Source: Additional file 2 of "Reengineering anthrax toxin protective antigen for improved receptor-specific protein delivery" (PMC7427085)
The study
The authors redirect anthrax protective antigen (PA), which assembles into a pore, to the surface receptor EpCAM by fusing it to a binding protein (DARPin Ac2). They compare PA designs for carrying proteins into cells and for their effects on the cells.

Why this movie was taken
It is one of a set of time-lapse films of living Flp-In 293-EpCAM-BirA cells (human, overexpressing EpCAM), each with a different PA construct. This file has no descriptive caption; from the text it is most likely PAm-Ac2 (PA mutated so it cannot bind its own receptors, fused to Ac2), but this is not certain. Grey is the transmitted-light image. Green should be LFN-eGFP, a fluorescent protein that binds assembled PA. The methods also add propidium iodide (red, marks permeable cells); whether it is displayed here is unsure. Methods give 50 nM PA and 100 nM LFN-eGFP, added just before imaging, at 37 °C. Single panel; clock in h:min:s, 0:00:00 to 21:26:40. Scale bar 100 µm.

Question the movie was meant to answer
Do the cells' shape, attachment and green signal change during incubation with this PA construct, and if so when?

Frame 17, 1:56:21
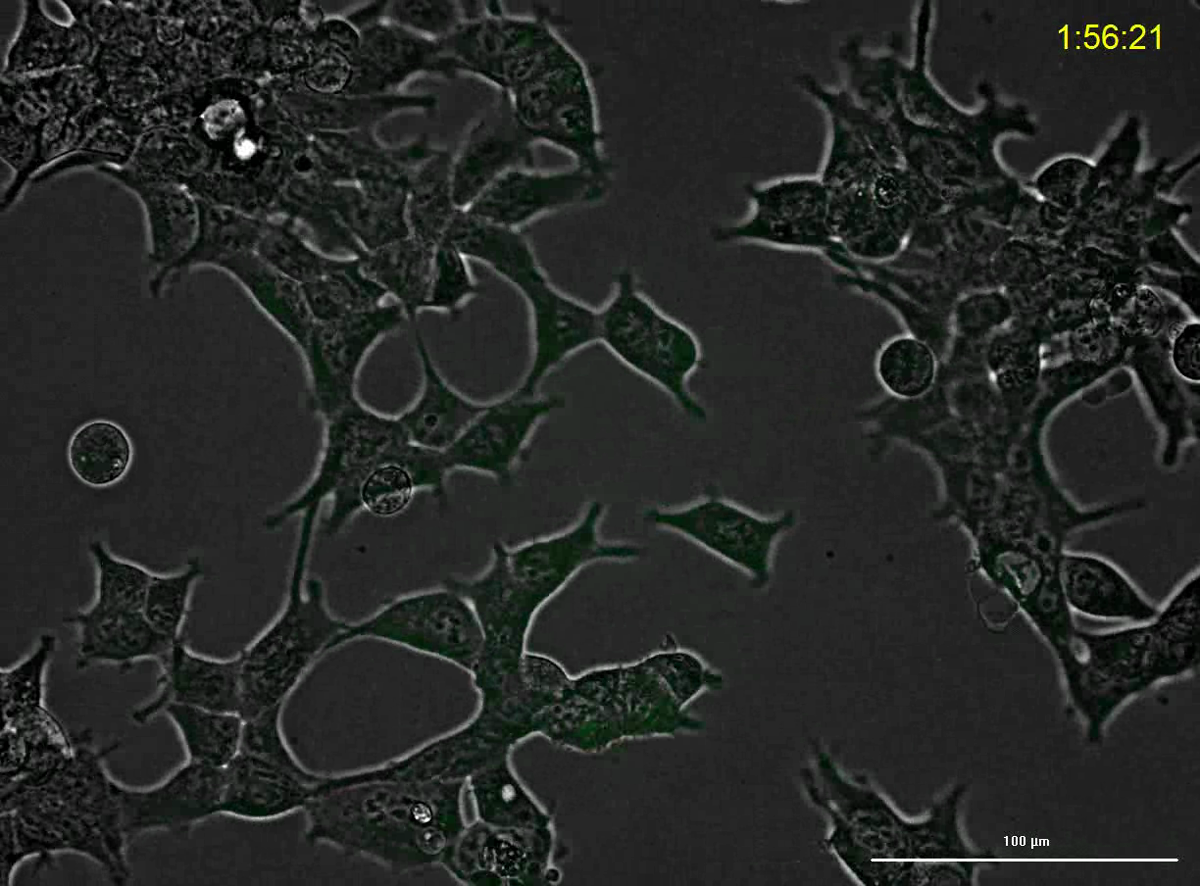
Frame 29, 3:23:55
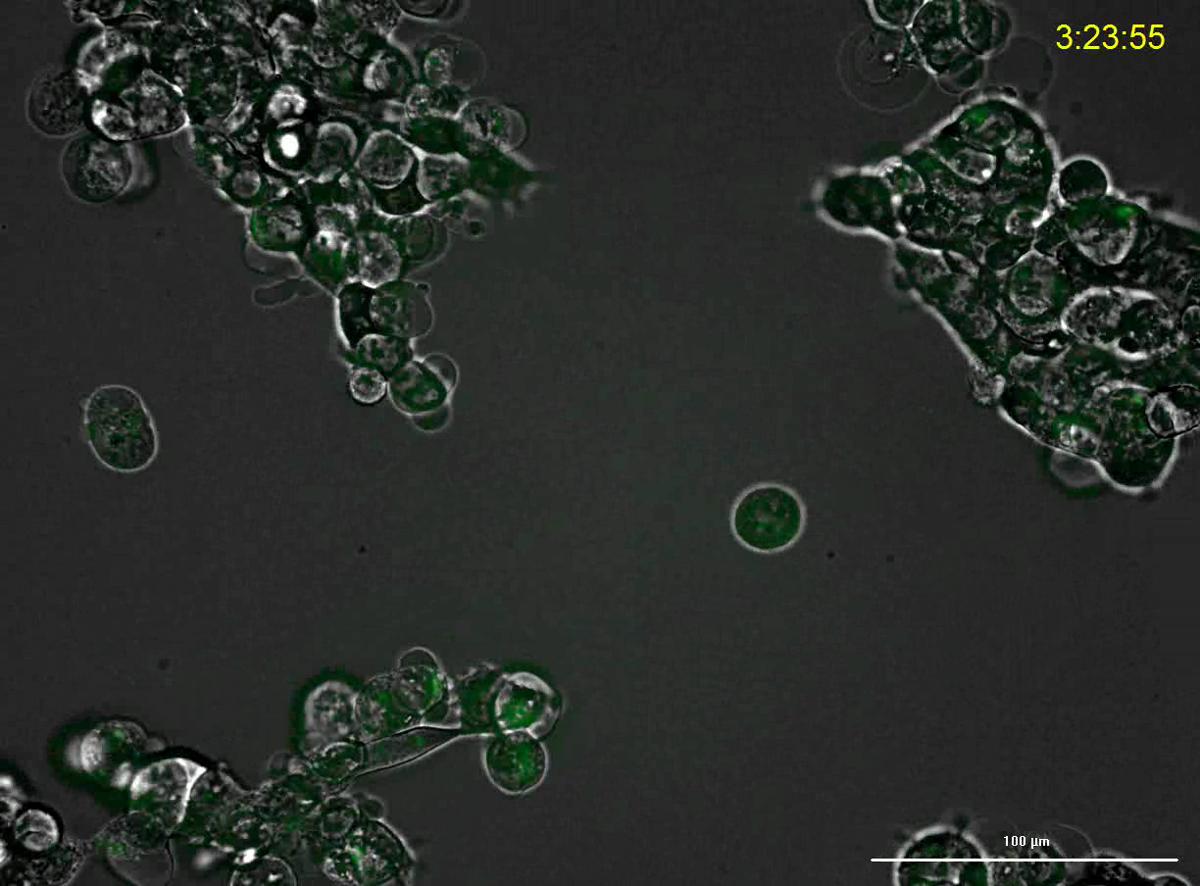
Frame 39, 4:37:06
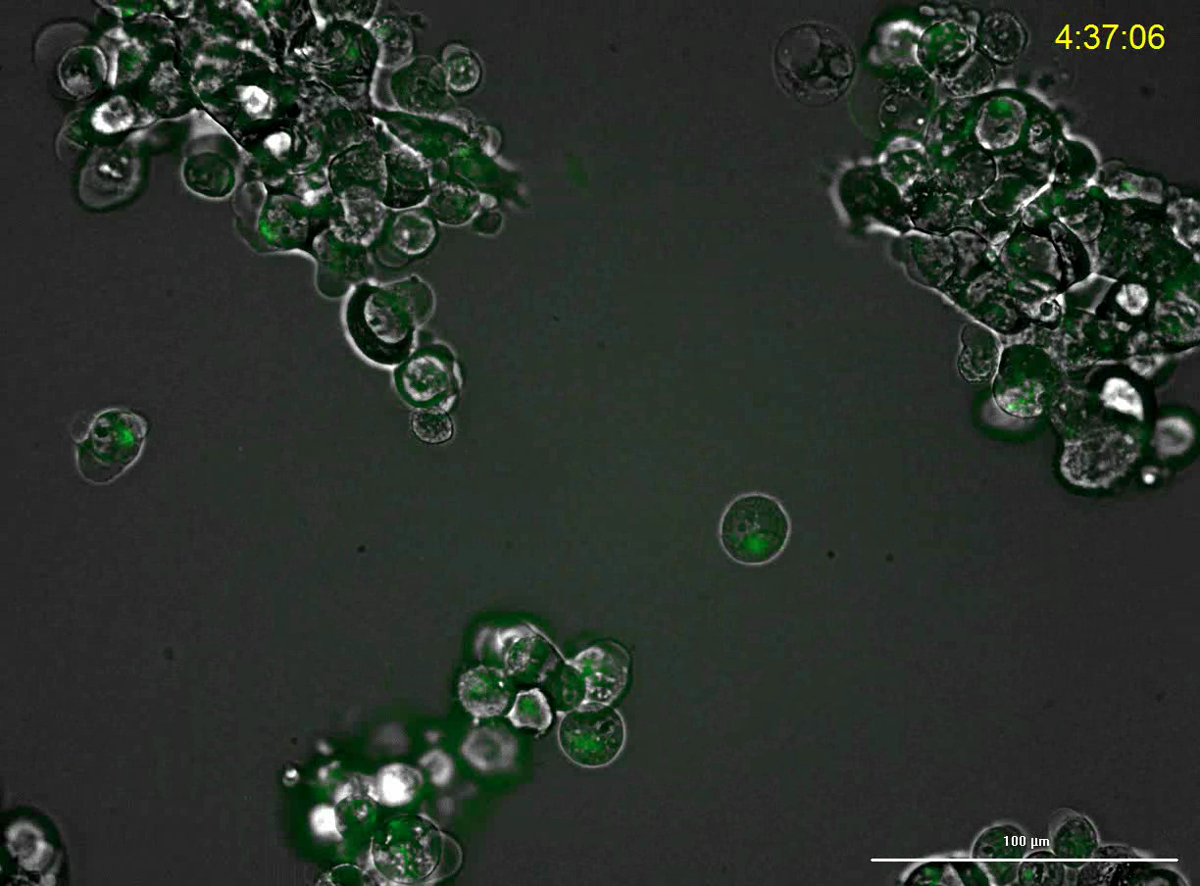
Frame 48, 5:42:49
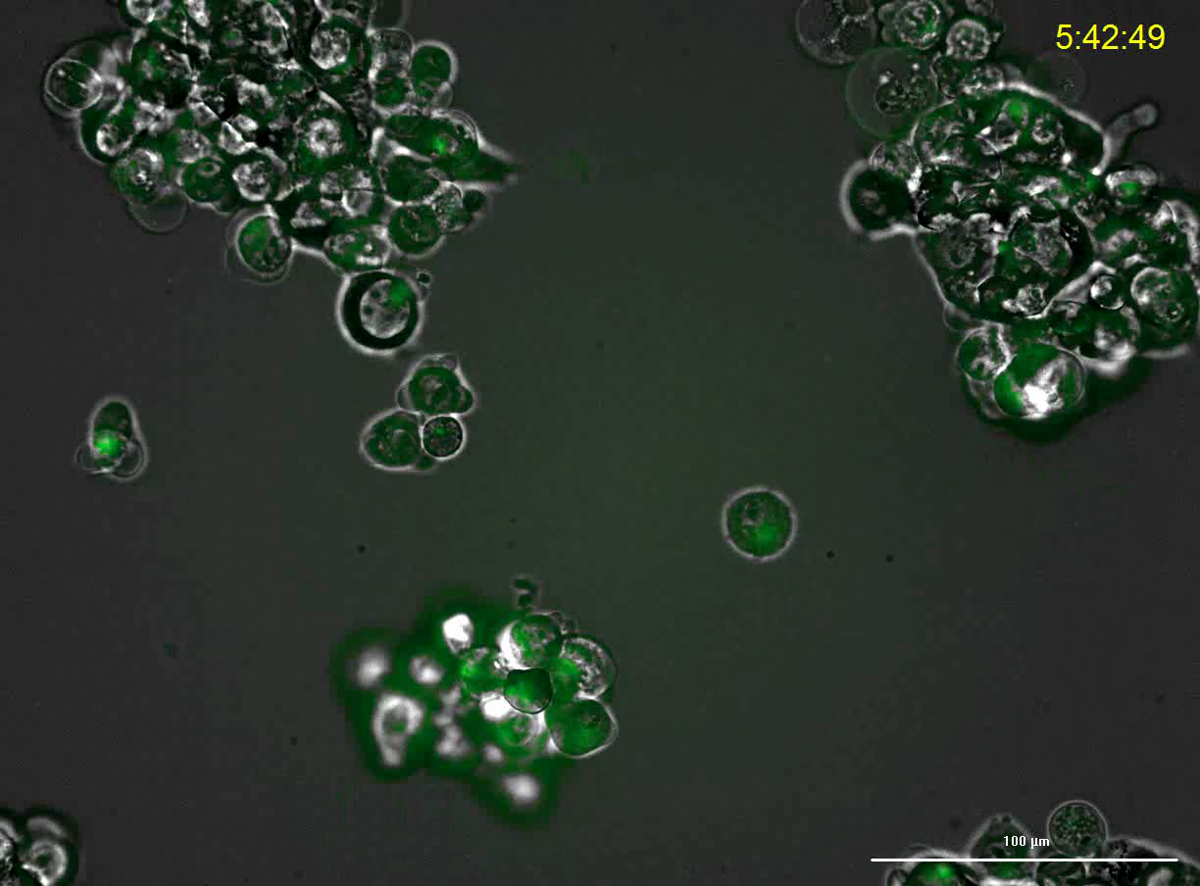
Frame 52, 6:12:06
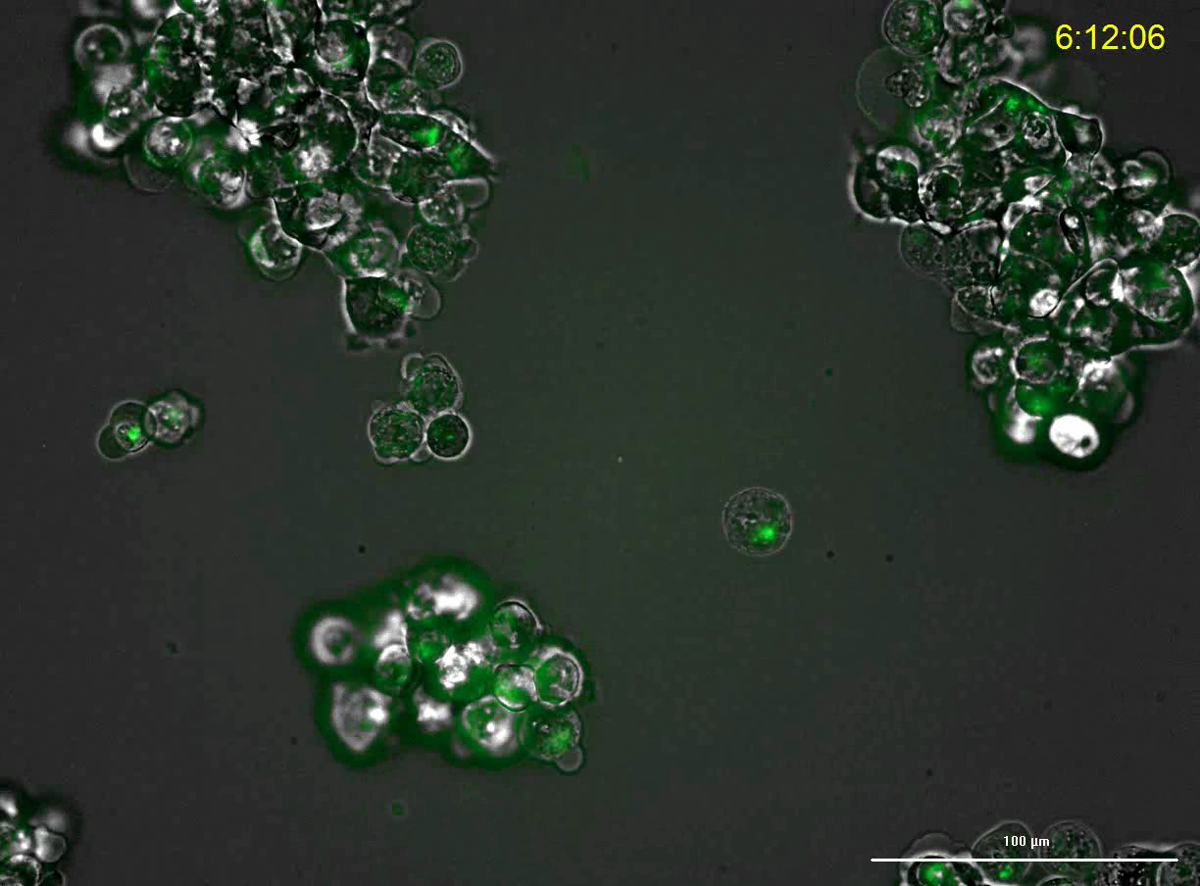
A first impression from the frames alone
Detachment is nearly synchronous, but apparent membrane failure is spread over many hours. Seen: cell-covered area falls steeply between 1:56 and 3:24 across separate islands. Loss of refractile outlines then comes cell by cell: 12:10, 13:46 (two cells in one step) and 18:24, with the isolated cell's envelope fading from about 17:48. Inference: two separable processes are likely. One is an early shared signal, such as calcium entry, potassium loss or contractility at a threshold of pores. The other is a slow race between damage and repair with a different endpoint in each cell. A single lytic process would be expected to give more similar spreads.

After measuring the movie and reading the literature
Cells round up early, look ruptured much later
In one film of human cells given a retargeted anthrax pore protein, the cell layer pulled together mostly within about two to four hours, while the five cells whose outlines could be followed lost them only at about 12 to 18 hours; whether these are two separate processes was not tested.

The decisive test is missing: rounding and dye entry were not timed in the same cells. The 20x films show no propidium iodide, and rounding cannot be scored in the 10x films. The two-process claim therefore stays untested.

What is seen: cell-covered area falls from 59% to 26%, half by 2.3 h and 90% by 4.4 h. Nine of ten scored tiles have half-times of 1.8-3.2 h; one is at 6.7 h. Rounding runs from about 2:03 in the lower island to 3:20 in the lone cell and later in the upper islands. 'Nearly synchronous' fits the start of retraction, in one field; connected cells pull one another and are not independent.

Late outline loss is readable in five cells. One fades over 11:27-12:11, two change within one step at 13:46, one fades slowly towards about 18 h, and the isolated cell loses its halo at about 15:06-15:28. The reported 17:48 event is its thin balloon fading, with changing focus. Both rounding and failure are timed in one of five; the pair seems to come from a cell already round before the collapse.

Fig. S2 shows this same field and identifies PAm-Ac2. In file 4, same construct, dye-positive spots rise from 19 to 176-192, mainly after 5 h; in the low-toxicity control from 26 to 42-48. The tight collapse is reproduced in none of three other films; file 3 collapses over 2.3-12.7 h.

I favour, at about 45%, one pore-mediated insult crossing a low and later a high threshold. Dye half-time depends on the cutoff, 8.0 to 12.7 h. Evidence against is substantial: two of five failures are abrupt; green levels off by about 12 h; and in 29 tracked cells dye onset varies more (quartiles 5.8-13.1 h) than the median rise lasts (4.1 h; a check, 205 of 239 tracks unusable). These fit a separate terminal step too (about 30%). The paper's report of strongly dye-positive detached cells at 3 h favours early permeability and is in tension with its own curve, flat until 4-5 h; I cannot resolve this.

The paper already plots the lag and slow rise and invokes tolerance of some pores, without per-cell spreads. Early rounding with necrosis is known for a beta-toxin, and swelling and necrosis for iota-toxin's binding component. What remains new is timing in one field and five cells.

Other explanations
1) The reader's two separable processes, about 30%. For: long gap (the isolated cell, n = 1, rounds at 3.4 h and fails at about 15.3 h), abrupt terminal steps in 2 of 5, PI onset spread wider than PI rise time, late failures after green has levelled off. Against: no ion, contractility or repair measurement; n = 1 for pairing; unequal spreads at two thresholds are also expected from one process, so the stated premise does not discriminate.
2) Membrane already permeable at rounding; the late change is corpse decay, about 18%. For: the paper reports detached, highly PI-positive cells at 3 h; clear blebs by 2.3-3 h. Against: Fig. 2c and file 4 show little PI gain before about 4-5 h, though at 10x and with a cutoff, and rounding cannot be scored in file 4.
3) Focus, crowding or phototoxicity for the whole pattern, about 7%. Focus change explains part of the isolated-cell fading. Against: PI spots rise from 19 to 176-192 in file 4 but 26 to 42-48 in file 5.

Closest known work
Nearest: PMC7427085, the source (opened; figures 9-11): same cells and construct, detachment, lag and a PI curve spread over hours. Left as new: only the approximate timing of collapse in this one field and of outline loss in five cells.
PMC3667183 (passages opened): C. perfringens beta-toxin; endothelial cells change from about 1 h, retract and round, with PI scored at 2, 4, 16 h, potassium efflux and calcium rise. Same: early rounding with a pore former; differs: toxin, cells, fixed-time populations.
PMC10747272 (passages opened): review of iota-toxin Ib, the binding component of another binary toxin; alone it makes pores, swelling, ATP loss, PI entry and necrosis in A431/A549; no synchrony comparison.
PMC6024578 (passages opened): review; small beta-barrel pores disturb ions and ATP, with repair over hours; general support only.
PMC7914786, PMC4726729, PMC3720895: abstracts only, not opened.

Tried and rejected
Texture area in files 4 and 5 rises, with focus spikes about every 4.3 h, so it cannot score rounding there. First PI tracker hopped between neighbours; half-times not relied on. Fixed-window PI traces kept 20 late-biased cells. One-to-one linking scored 29 of 239 tracks, 205 lost or starting bright; indicative only. PI cutoff 10 too noisy. The fixed window for the upper pair cell includes its neighbour and granules and does not stay low after frame 114, so that event rests on the frames. Per-cell rounding versus PI correlation: not obtainable, since the 20x films show no PI and the 10x films do not resolve rounding.

